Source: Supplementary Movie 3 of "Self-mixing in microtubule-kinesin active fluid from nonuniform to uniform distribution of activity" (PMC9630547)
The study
The authors work with a cell-free fluid of microtubules (bovine brain tubulin), Drosophila kinesin motor dimers and a depletant that bundles the microtubules. Motors fuelled by ATP slide microtubules apart and stir the fluid. The ATP is caged and is usable only after ultraviolet (UV) exposure, so chosen regions can be switched on. The authors study mixing when activity starts out unevenly distributed.

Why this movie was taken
It follows a suspended dye rather than the fluid's own motion. The fluid contains a UV-activated (caged) fluorescent dye, shown in magenta, and only the left-hand side of the container was exposed to UV. Two samples are stacked: top, inactive fluid; bottom, active fluid, where the same exposure also releases ATP. How the top sample was kept inactive is not stated. Microtubules are unlabelled, so only dye brightness is seen. The clock reads hour:minute:second, from 00:00:00 to 04:00:00. Scale bar 1 mm.

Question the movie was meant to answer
How does the distribution of the dye change over time in each of the two samples, and does it differ between them?

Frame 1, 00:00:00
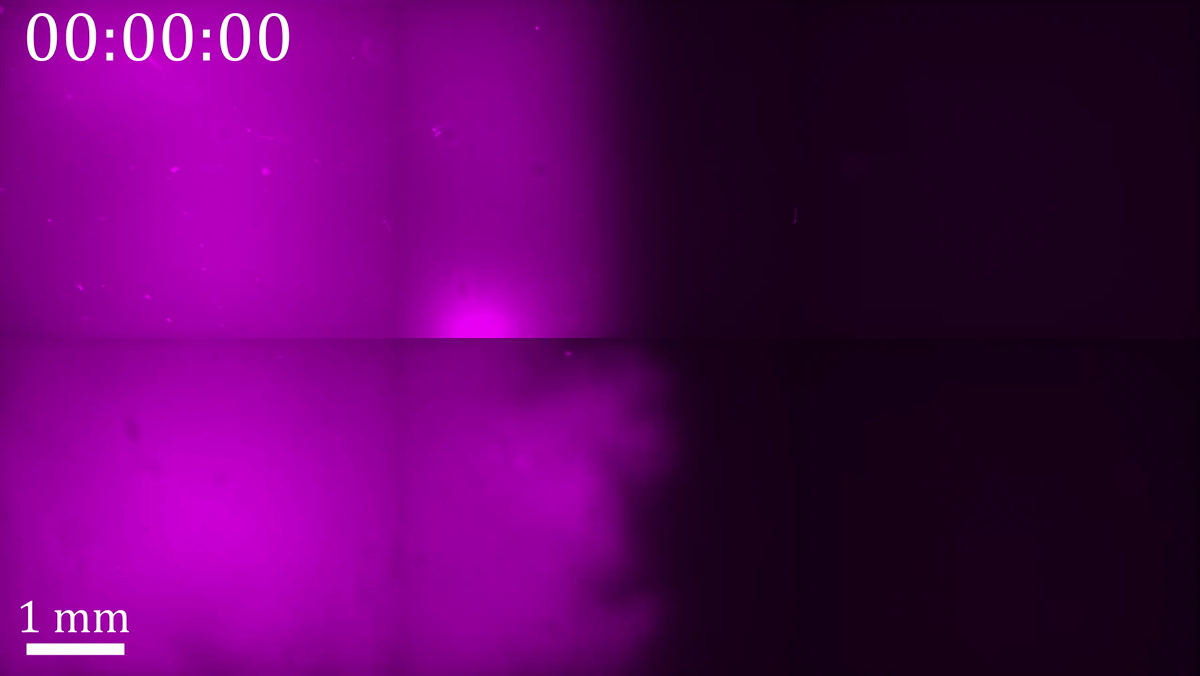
This is a cell-free active fluid, in which kinesin dimers can crosslink microtubules bundled by the depletant. As the motors hydrolyse ATP they walk along neighbouring filaments and slide oppositely oriented ones apart. In comparable fluids the bundles repeatedly extend, break and rejoin, and this rearranging network stirs the surrounding liquid (PMC8263611). Here UV uncages the dye on the exposed side and, in the active sample, also releases ATP there, so the fuel and the tracer start out in the same region. The dye reports where exposed fluid, or dye diffusing out of it, has gone; it does not show microtubules or motor activity directly. The inactive sample should reveal spreading by diffusion alone, and the active one diffusion plus stirring. ATP can also spread, so the active region itself may expand.

Both samples are still strongly segregated, with the unexposed half dark because its dye remains caged. The inactive fluid has a straight, smoothly graded boundary, already about 0.7 mm wide, as expected without stirring. The active fluid's boundary is lobed, with dye-rich tongues and dark inlets a few hundred micrometres across, so motor-driven flow has probably begun folding it by clock zero, although a single frame cannot show motion. Broad brightness bands within the exposed halves probably reflect mostly uneven illumination. The compact bright patch at the inactive fluid's lower edge is too local for that and may hold extra uncaged dye, which would spread with time.

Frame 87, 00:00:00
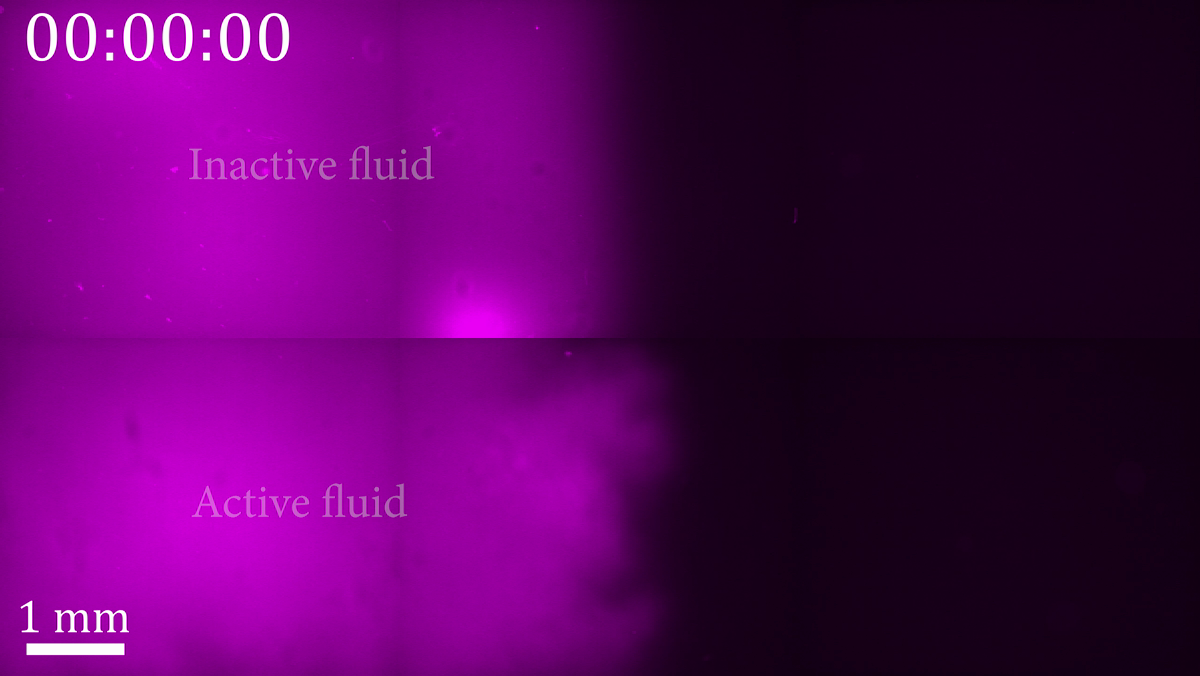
Neither fluid has changed, because the movie holds its starting image while the samples are labelled: the clock stays at 00:00:00, and the active fluid's tongues and inlets keep exactly the same shape. This stillness is therefore no evidence that the motors are idle or that the dye is not spreading; no experimental time has passed.

The labels confirm which sample is which, so the comparison starts from a smooth dye boundary in the inactive fluid and a folded one in the active fluid. That folding still fits motor-driven flow beginning between UV exposure and the first image, but an unevenly exposed edge or disturbance during loading cannot be excluded until the boundary is seen to move.

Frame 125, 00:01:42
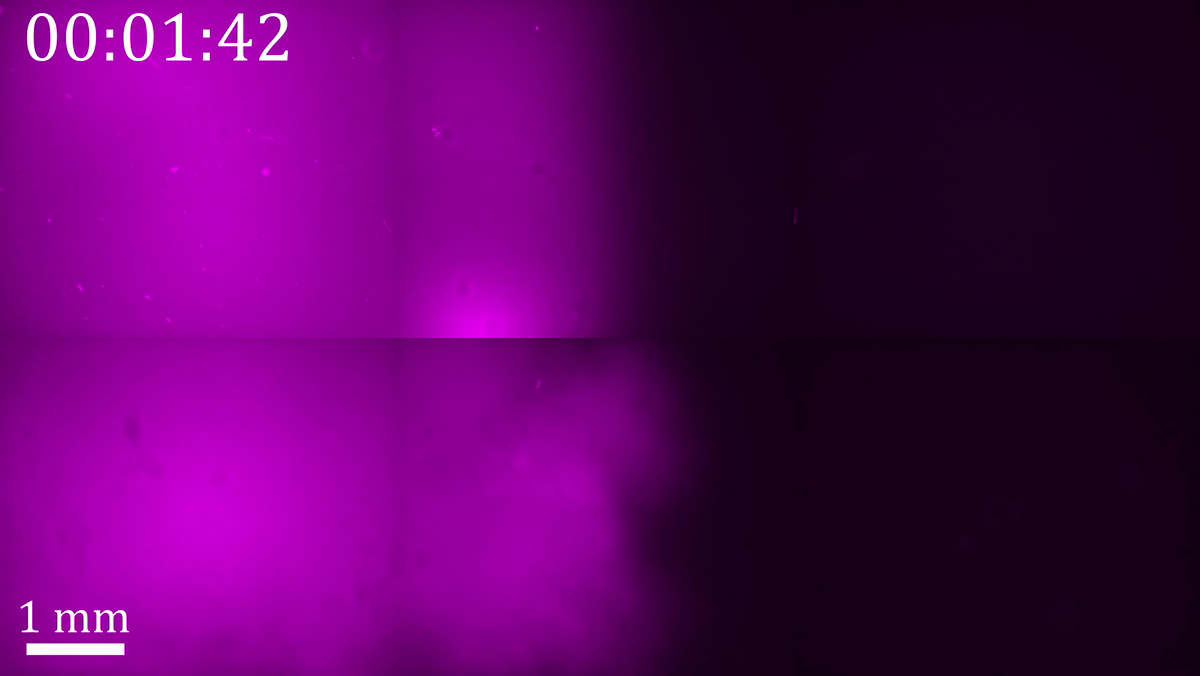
The active fluid is now visibly stirring its dye, most likely because kinesins fuelled by the released ATP are sliding microtubule bundles that drag the surrounding liquid. Along its boundary the two upper tongues merge into one broad lobe, the dark notch nearer the bottom softens and largely fills, and the dyed edge creeps perhaps 0.1–0.2 mm into the unexposed side. Meanwhile a suspended speck follows a curved path, ending about 0.4 mm back toward the exposed side at a net 4 µm/s. A dim pocket also opens along the lower edge more than 2 mm inside the boundary, so flow is moving dye deep within the exposed half too. These opposing movements argue against simple bulk drift and strengthen the earlier reading that flow folded the boundary.

The inactive fluid keeps its straight edge and its specks stay put, so it shows no comparable flow. Its dye is nevertheless diffusing: the bright patch at its lower edge loses roughly 15% of its excess, and the faint foot of its boundary creeps about 0.1 mm outward without changing shape. In the active fluid, diffusion probably helps blur the fine tongues that flow creates. Whether ATP is also spreading cannot be seen here.

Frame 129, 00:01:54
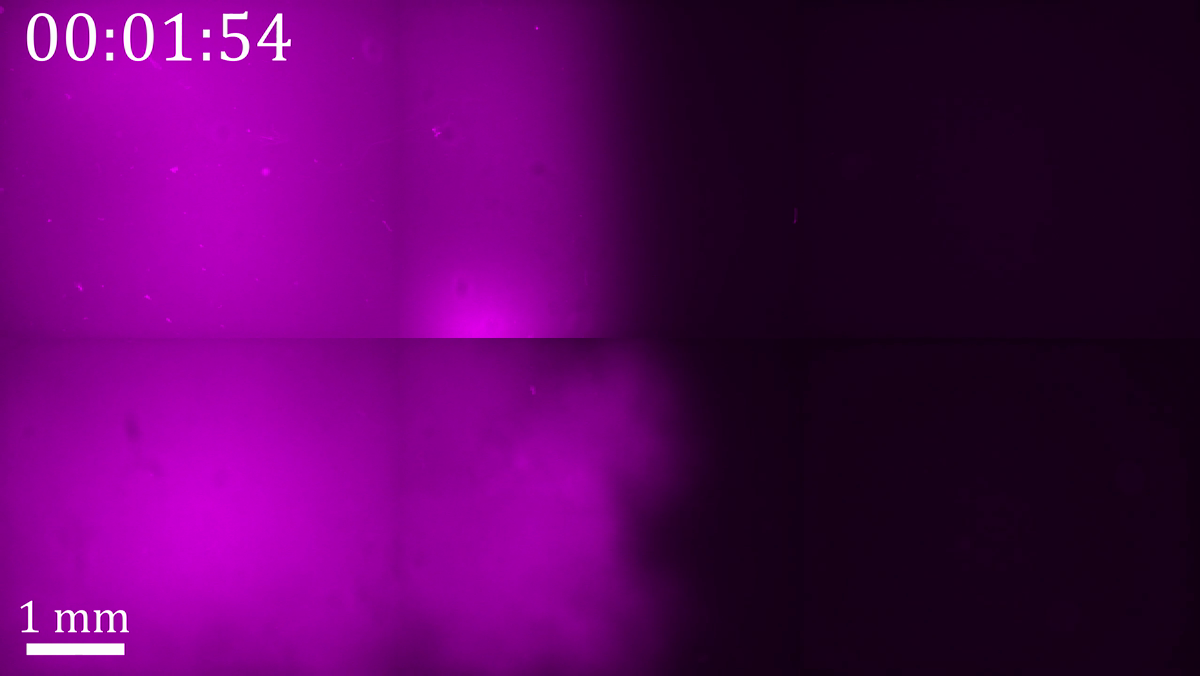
The active fluid keeps flowing, but 12 seconds is too short for its motor-driven stirring to redraw the dye boundary. The suspended speck near its upper edge drifts steadily about 0.08–0.09 mm further into the exposed side, roughly 7 µm/s, the same order as before. The liquid around it is therefore still moving, most likely dragged by microtubule bundles that kinesins are sliding apart. At that speed, fluid crosses only a fraction of a lobe several hundred micrometres wide, which explains why the tongues and the dark inlet between them look nearly unchanged.

The inactive fluid's specks and straight edge stay fixed. Over such a brief interval a small dye could diffuse about as far as this flow carries it. Steady flow should outpace diffusion later, because carried distance grows in proportion to time and diffusive spread only with its square root. A momentary brightening of the exposed active fluid reverses within seconds, so it reflects illumination rather than fresh dye release.

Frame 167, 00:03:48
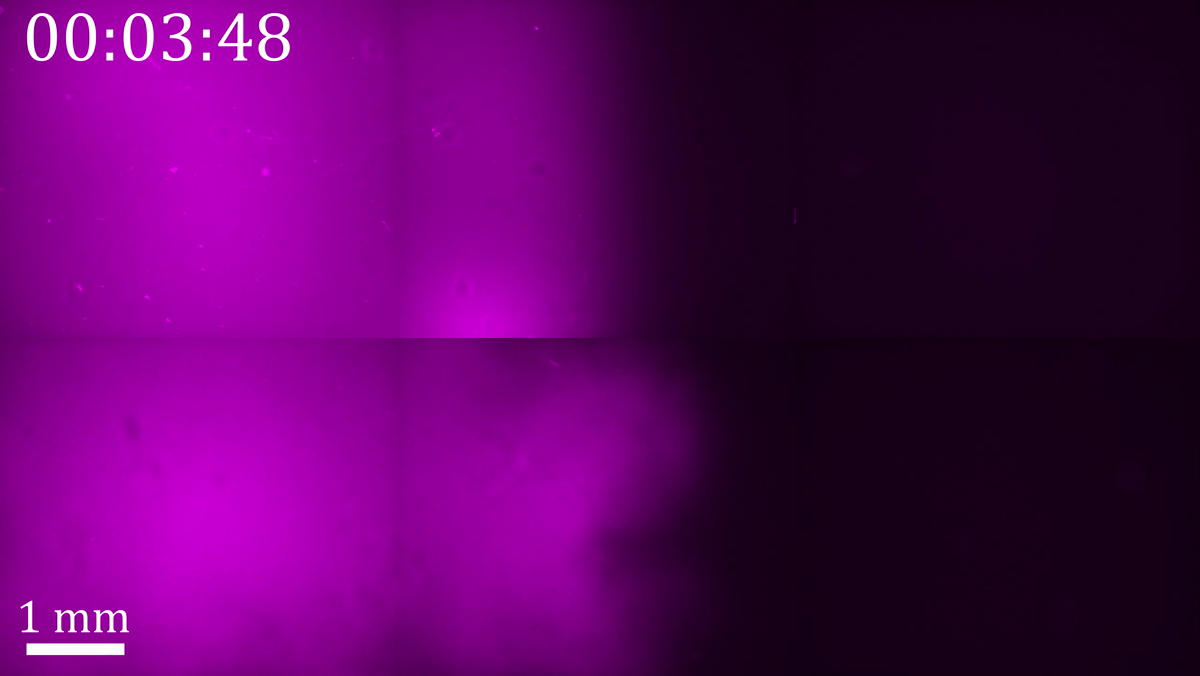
The active fluid is stretching and folding its dye boundary by exchange in both directions. Its upper dye-rich lobe pushes about 0.15–0.2 mm further into the unexposed side, while the dark inlet below it cuts roughly 0.3 mm deeper into the exposed side and shifts downward. Dark fluid also creeps inward along the sample's upper edge. Such paired outflow and inflow is expected because liquid displaced by sliding microtubule bundles must be replaced; diffusion alone would blur the inlet rather than deepen it.

The suspended speck stalls for about 30–40 s, then turns toward the unexposed side and on toward the upper edge at about 5 µm/s, tumbling as it goes. Local flow is therefore unsteady, probably because bundles buckle and reorganize. This qualifies my steady-flow argument: repeatedly redirected flow would eventually spread dye like enhanced diffusion.

The inactive fluid shows what diffusion alone does over the same time: its specks stay put and its edge stays straight, but the bright patch at its lower edge keeps fading and widening, and the faint foot of its gradient moves roughly 0.1 mm outward.

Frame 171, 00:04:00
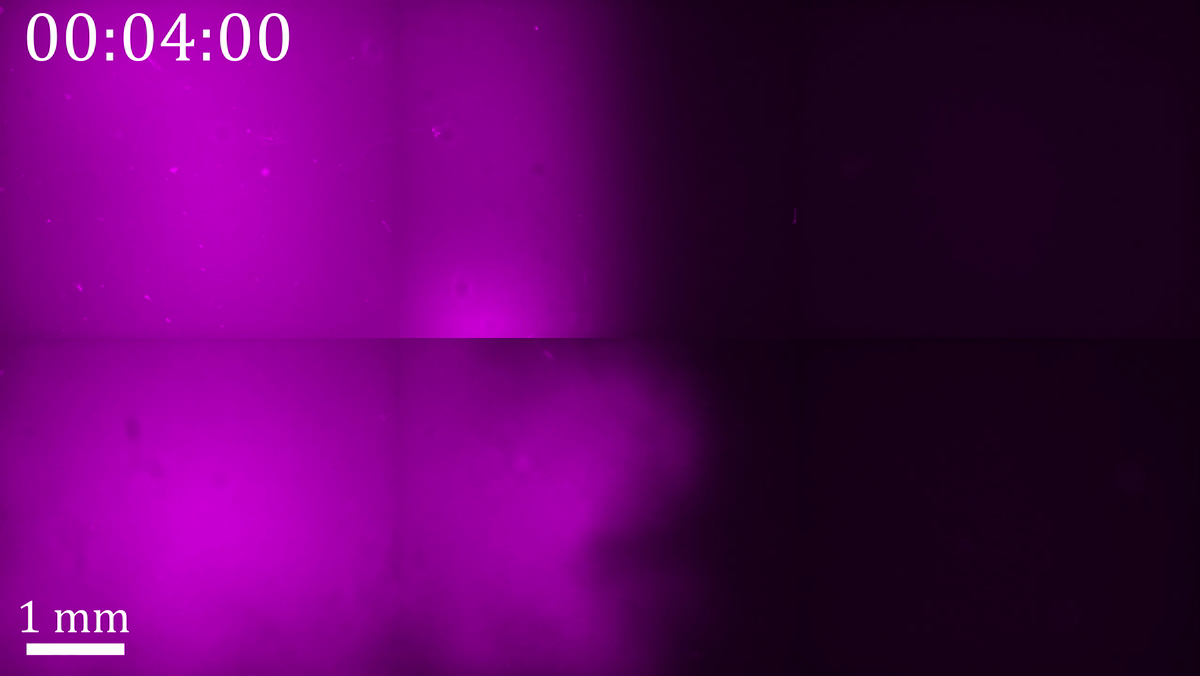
The active fluid keeps stirring, but another 12 seconds is again too short for it to reshape the dye boundary. The speck near its upper edge continues toward that edge, covering roughly 0.12 mm (about 10 µm/s, its fastest stretch since the first minute), but its sideways drift is now slightly back toward the exposed side. This change of speed and heading fits an unsteady flow, as expected if kinesin-driven bundles keep extending, bending and re-forming, although the bundles themselves are unseen.

The dark inlet may reach slightly deeper into the dyed fluid, consistent with continued inflow of unexposed liquid, while the upper lobe's leading edge has not clearly advanced. Any such shift is of the order expected at the speck's speed over this time.

The inactive fluid's specks and straight dye edge stay fixed. Its exposed half brightens briefly and then returns to its former level, which reflects illumination rather than dye release or transport.

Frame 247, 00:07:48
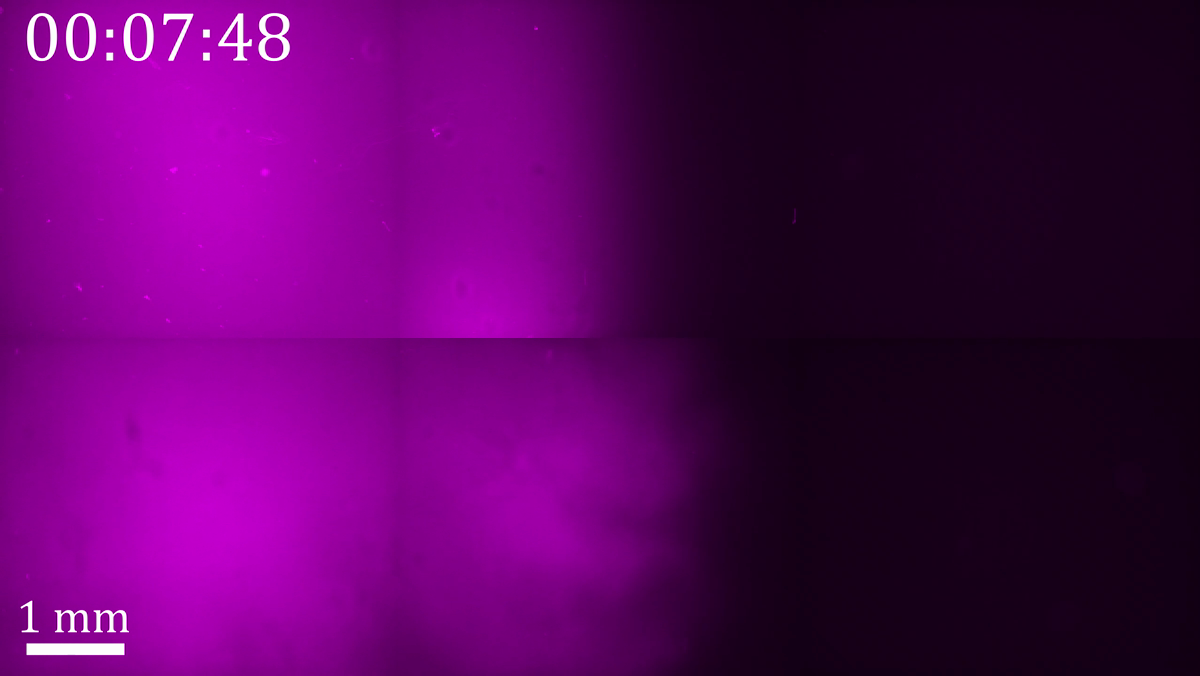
The active fluid is now going through a round of stretching, folding and blending. The dark inlet first moves deeper and downward, then draws out into a streak partly enclosed by dyed fluid. By about 00:06:30 that inner streak is mostly smeared out, leaving a blunter dark notch near the lower edge roughly 0.5 mm back toward the unexposed side. Soon a new dark finger cuts in roughly 0.6 mm higher than the old inlet, near 5 µm/s, while the lower notch persists. The exchange therefore relocates rather than following one fixed vortex, as expected if kinesin-driven bundles keep reorganizing.

Inlets probably fade because flow thins them to a scale a small dye can cross, roughly 0.1–0.25 mm in one to two minutes at the rate the inactive fluid suggests; overlap of layers at different depths could also make them look blended. Dye fills in along the upper edge too, reversing the earlier dark inflow, while the upper lobe's front gains little ground.

The inactive fluid's specks remain fixed and its edge stays straight, but its gradient broadens by about 0.1 mm and its bright lower patch drops to about half its starting excess. Diffusion is therefore active there, yet it smooths and never produces such rearrangement.

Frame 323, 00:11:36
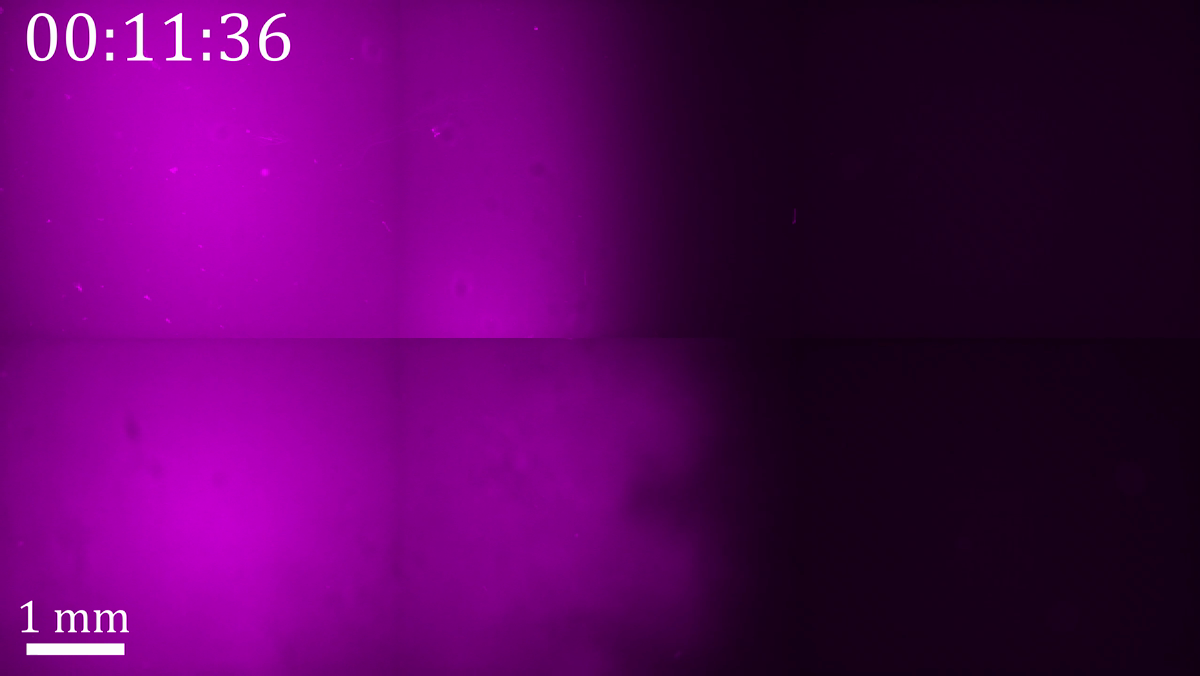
The active fluid completes another cycle of engulfing and blending unexposed liquid, leaving its dyed region near the boundary more uniform. The dark finger moves deeper, and by about 00:09:06 dyed fluid has partly closed its mouth. The trapped pocket then drifts inward while breaking into faint streaks, mostly gone by 00:10:54. Meanwhile a fresh inlet forms near its former mouth and sharpens by 00:11:36, as dyed lobes above and below it push roughly 0.2 mm into the unexposed side and dark liquid returns about 0.3 mm along the lower edge. The bright patches beside the boundary dim as the dark pocket disappears, as expected if dyed and undyed liquid are mixing. Repeated, shifting entrainment fits kinesin-driven bundles that keep reorganizing.

The inactive fluid's specks stay fixed while its straight edge goes on softening, to about 1 mm wide from 0.7 mm at the start, and its bright lower patch keeps fading. Both changes fit ordinary small-molecule diffusion at the order of 100–300 µm²/s. In the active fluid the inlets vanish within minutes, probably because stretching makes them thin enough for diffusion at that rate to finish the blending, with overlap in depth perhaps helping.

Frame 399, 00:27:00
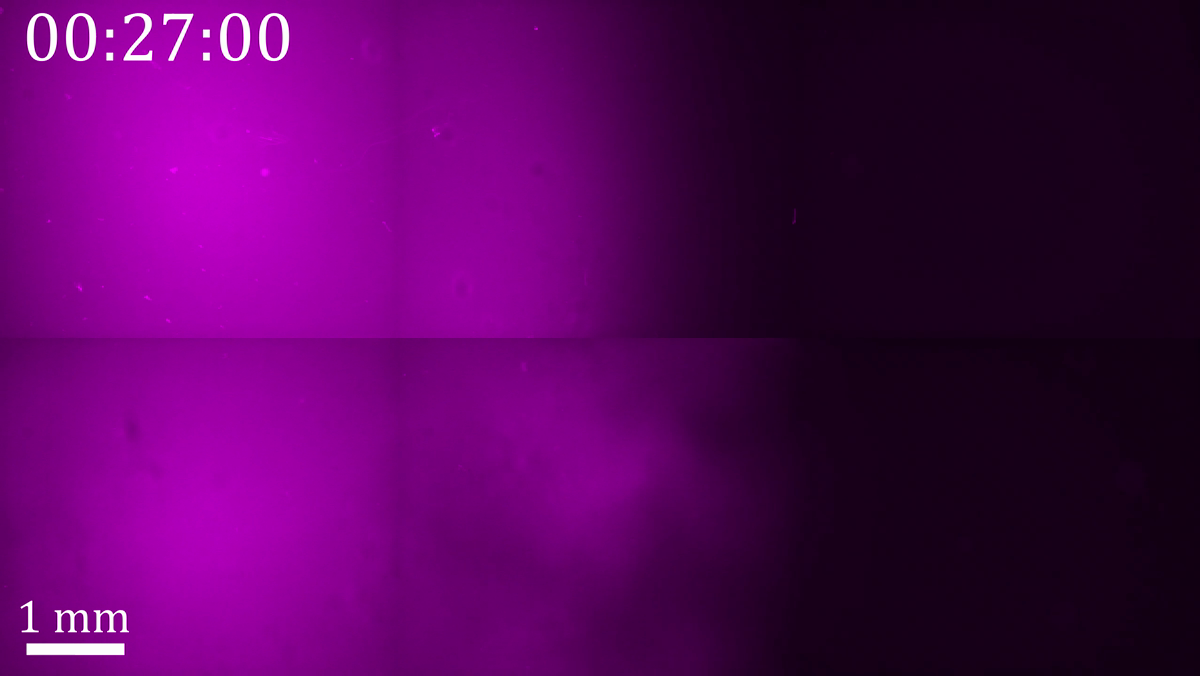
The active fluid is carrying dye outward while folding dye-poor liquid back among the dyed tongues. Over the first three minutes its upper tongue narrows and reaches roughly 0.2–0.3 mm further into the unexposed side. The central inlet persists, a second cuts in near the lower edge, and a notch then opens near the upper edge. With images now three minutes apart, the pattern is largely new each time: the folds are blurred at 00:18:00, a broad central tongue has pushed out by 00:21:00 while dark liquid returns about 0.5 mm along the lower edge, and by 00:27:00 that lower edge has refilled and dim regions flank a dye-rich central patch. The dyed front then lies roughly 0.4–0.5 mm further out, although the image seam there may hide its faint leading part. Net advance far below the speck's earlier 5–10 µm/s suggests that kinesin-driven flow mostly carries liquid back and forth.

The inactive fluid's edge is still straight and its specks fixed, but its gradient is another 0.2 mm broader and its bright lower patch has lost most of its excess, as expected for diffusion without stirring.

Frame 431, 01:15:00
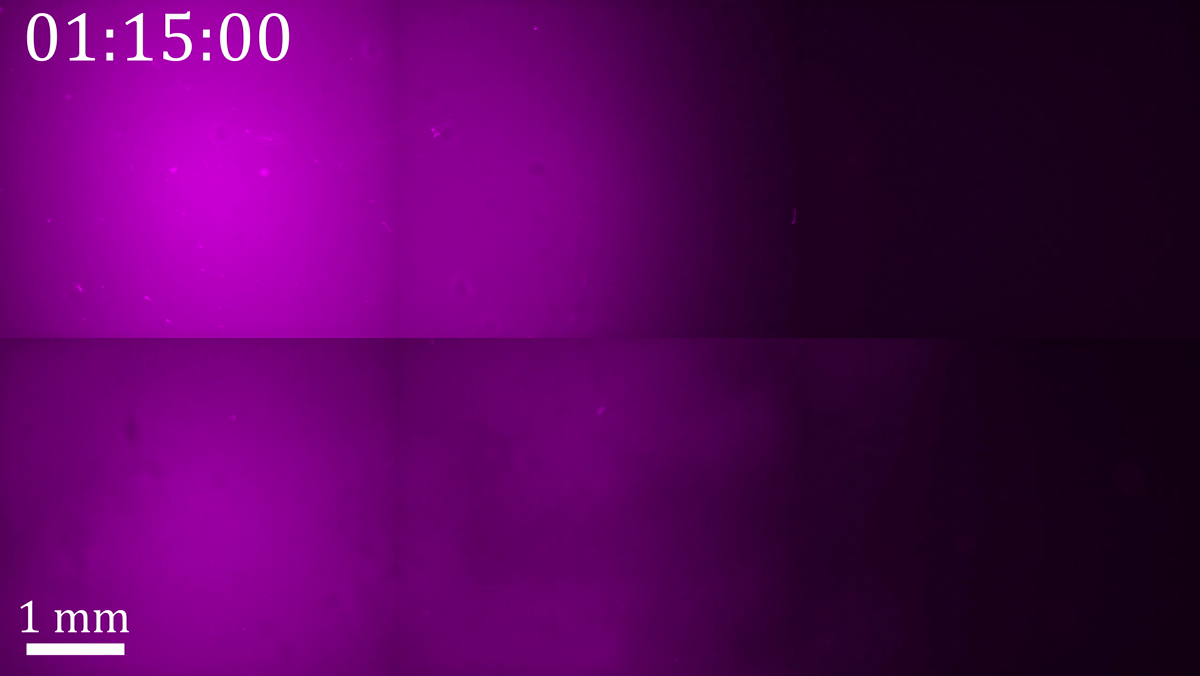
The active fluid is now diluting its whole dye reservoir, as stirring exchanges dyed liquid with liquid from elsewhere. Its exposed half dims steadily, right back into the region far from the boundary, while the faint dye front moves roughly 1.5 mm outward at a nearly steady 0.5 µm/s. The gain beyond the boundary looks too small to account for all the loss, so some dye has probably been stirred out of view. The inactive fluid's exposed half stays bright, which argues against photobleaching if both were imaged alike.

Stirring continues throughout: the central dye-rich patch breaks up, lobes and inlets re-form by 00:51:00, blur by 01:06:00, and give way to an upper tongue beside a dimmer pocket by 01:15:00. Folding beyond the starting boundary suggests that ATP travels with the dye and recruits kinesins there, although active liquid nearby could also drive it. The front advances about ten times more slowly than the early speck moved, which again fits back-and-forth transport rather than steady streaming.

The inactive fluid's straight gradient broadens further and its bright lower patch disappears, with only a faint glow beyond the boundary, consistent with diffusion.

